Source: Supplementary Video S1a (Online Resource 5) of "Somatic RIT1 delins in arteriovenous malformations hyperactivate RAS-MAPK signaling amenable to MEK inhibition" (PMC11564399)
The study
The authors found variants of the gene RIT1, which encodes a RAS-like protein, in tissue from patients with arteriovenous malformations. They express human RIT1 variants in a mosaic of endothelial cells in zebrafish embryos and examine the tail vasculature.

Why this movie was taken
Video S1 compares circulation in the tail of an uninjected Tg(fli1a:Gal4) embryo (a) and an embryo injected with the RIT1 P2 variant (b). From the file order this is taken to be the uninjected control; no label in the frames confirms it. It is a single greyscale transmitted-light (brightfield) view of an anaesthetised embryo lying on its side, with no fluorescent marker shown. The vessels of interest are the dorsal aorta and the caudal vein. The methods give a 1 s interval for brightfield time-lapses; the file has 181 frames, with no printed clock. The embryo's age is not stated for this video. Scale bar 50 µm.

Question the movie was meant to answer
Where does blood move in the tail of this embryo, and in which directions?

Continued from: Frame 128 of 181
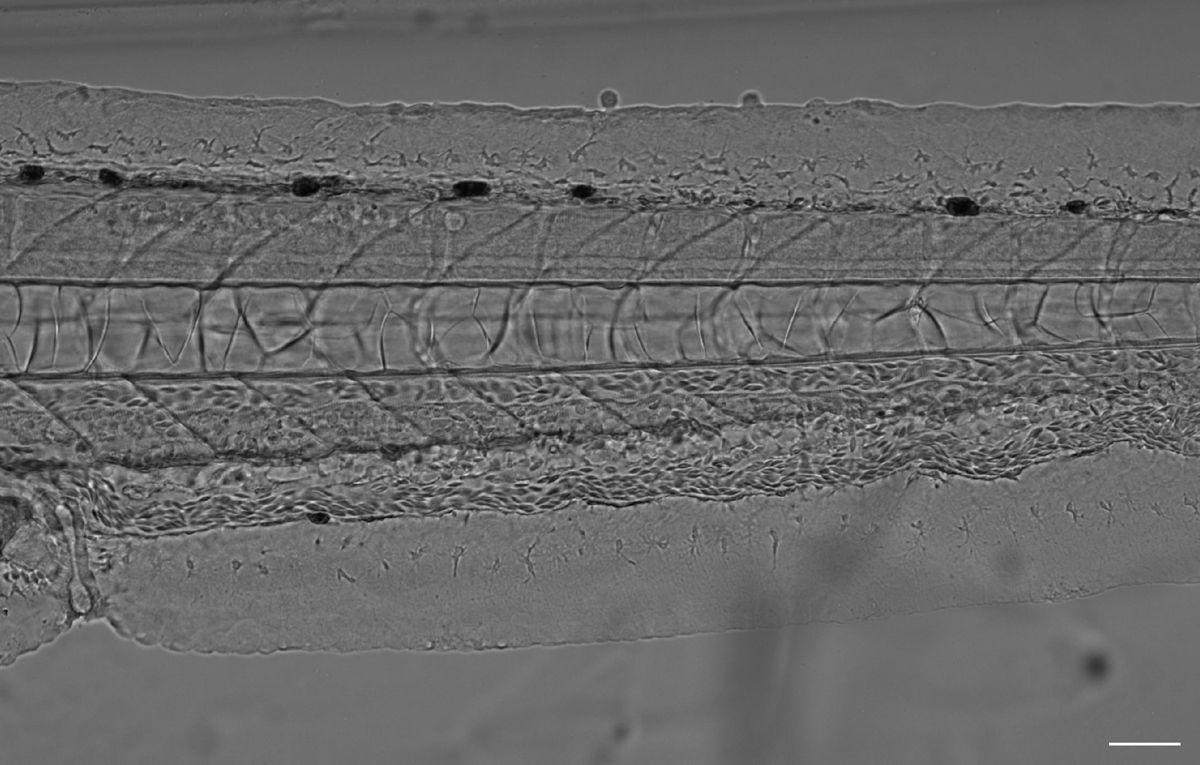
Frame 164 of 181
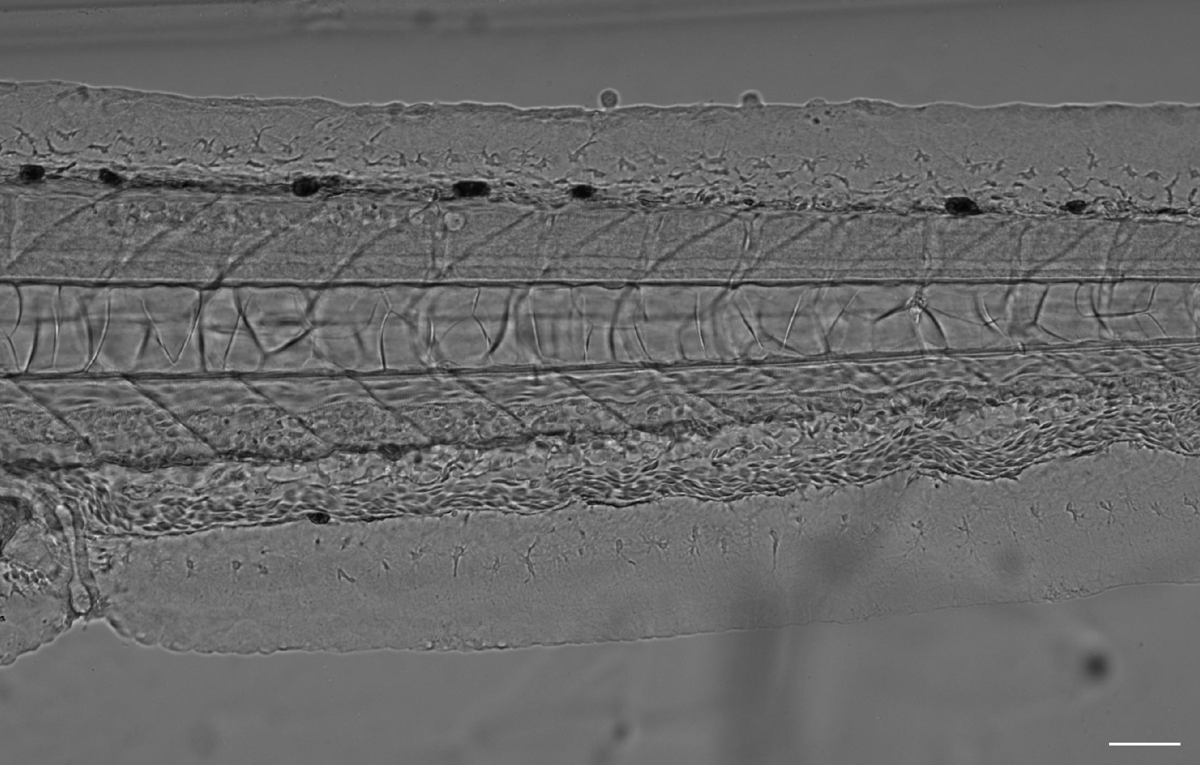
The heart is still perfusing the same vessels, and the embryo has reached no new circulatory state. Aortic erythrocytes are streaked now and were ovals at the last note, but this is again pulse phase: in the latest cycle they stay distinct, some tilted across the vessel, for several frames, then blur within one or two. Because sampling near a whole number of beats per frame would exaggerate any small change in heart rate, the similar cycle length suggests a steady rhythm under anaesthesia.

The caudal vein keeps its calibre and crowding, and its cells remain resolved while aortic cells streak, consistent with slower, balanced return. A narrow erythrocyte now lies lengthwise in an intersegmental vessel beside the neural tube, as expected where a slender tube probably admits cells almost in single file. Tilted cells still come and go in the venous plexus. No direct artery-to-vein channel has appeared, though small ones cannot be excluded, and flow direction remains unread.

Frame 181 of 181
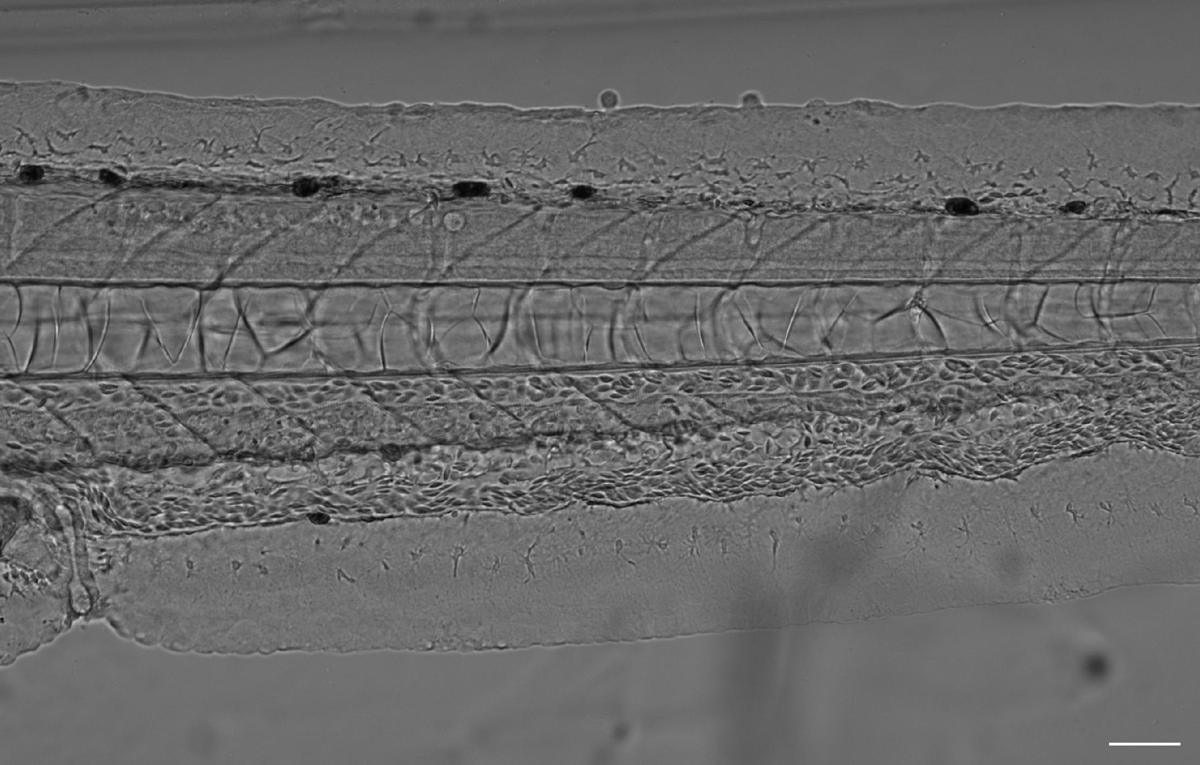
The heart is still driving the same pulsatile circulation as the recording ends, with no sign of failing flow or vessel remodelling. Aortic erythrocytes, streaked at the last note, become distinct ovals, blur quickly once more, then regain their outlines; they end sharp, with some tilted across the vessel. This is again pulse phase.

The caudal vein follows a weaker version of the same rhythm: its cells soften slightly at the start of the interval, sharpen, and soften again a frame or two after the aortic streaks before recovering, and in its tailward part they end a little less aligned than they began. The pulse therefore probably reaches the vein, damped. In the plexus, several narrow erythrocytes briefly lie side by side across the tail axis, probably edge-on in a slow branch.

Over the whole movie, blood moves through aorta, plexus and vein, and through the intersegmental vessels and the dorsal vessel that joins them. No large shunt appears, as expected of a control. Tailward aortic and headward venous flow remains an expectation from other work, because these frames cannot show direction.

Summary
The heart drives blood through a tail loop whose vessel layout stays unchanged over 181 frames, about three minutes if the 1 s interval holds. Erythrocytes in the dorsal aorta and caudal vein are replaced in every frame, while the aorta stays about 20–23 µm wide and the vein about 22–28 µm, so neither vessel visibly dilates, empties or stalls.

Aortic flow is pulsatile: erythrocytes are distinct in frames 1–4, streaked in 5–12 and 43, and distinct again in 101 and 181. This sequence recurs about every 13 frames (11.9–14 across the movie), a cycle aliased from a faster heartbeat; the notochord and aorta also shift by a fraction of a micrometre with the same period. Aortic cells are streaked in roughly 40% of frames, so fast flow probably fills about that share of each beat. The vein is crowded and its cells stay resolved, but their sharpness varies with the same period at about a quarter of the aortic amplitude, consistent with a damped pulse and lower peak speed.

Between the two, narrow erythrocytes come and go in the probable venous plexus among slower cells of the caudal haematopoietic tissue. All eleven intersegmental vessels that could be followed, and the dorsal anastomotic vessel, carry passing cells.

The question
The movie answers this partly. Blood moves through the aorta beneath the notochord and the caudal vein above the ventral fin (frames 1–4 onward), through the plexus between them (frames 4–11, 43, 174–178), and through the intersegmental and dorsal anastomotic vessels. No large artery-to-vein shunt appears, and the aorta stays filled and moving to the edge of the view, but small shunts cannot be excluded. The turn from artery to vein at the tail tip lies outside the view.

Direction is not shown. Cells move too far between frames to be matched: no consistent displacement emerges along the aorta, the vein or the intersegmental vessels, and streaks reveal only an axis. The authors' caption states that blood in the uninjected fish flows to the end of the tail and returns in the caudal vein. That this is that embryo is well supported: the companion brightfield movie instead shows blood crowded in a proximal lesion and little exchange farther tailward, as described for RIT1 P2. One embryo of each cannot establish how common the difference is.

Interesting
1. The aortic cycle may encode a steady heart rate. Allowing for aliasing at 1 s, a 13-frame period would fit about 1.9, 2.1, 2.9 or 3.1 beats per second, among other values; published rates rise from about 137 per minute at 48 hours to 171–178 at 72–80 hours (PMC13262856). The slow drift of the period would then mean a rate change of only about 1%. I am confident of the recurrence but not the rate. Filming heart and tail together at 100 frames per second or more would resolve rate and waveform.

2. The caudal vein carries a damped version of the aortic pulse: its sharpness follows the aortic cycle about two frames later (correlation 0.7). Aliasing could reverse that order, so the true delay is unknown. Weak axial-vein pulsation is normal in other zebrafish embryos (PMC6294260), so it does not imply a shunt. Confidence in the rhythm is good, in its route low: it could come through the plexus or from cardiac suction. Fast velocimetry in both vessels, including P2 siblings, would test this.

3. Cells of the caudal haematopoietic tissue move slowly beside the rushing blood. Just dorsal to the vein near the cloaca, a round body enlarges and disappears between frames 14 and 68, and a dark body shifts about 10 µm toward the cloaca between about frames 75 and 118, some 10–15 µm per minute at 1 s, then stays. Sharpness of the notochord and somites does not change, so focal drift is unlikely. A crawling leukocyte, a blood-forming cell or a shifting stromal or plexus wall cell could explain it; confidence in the movement is moderate, in the identity low. Macrophage, stem-cell and endothelial reporters imaged in three dimensions would distinguish these.

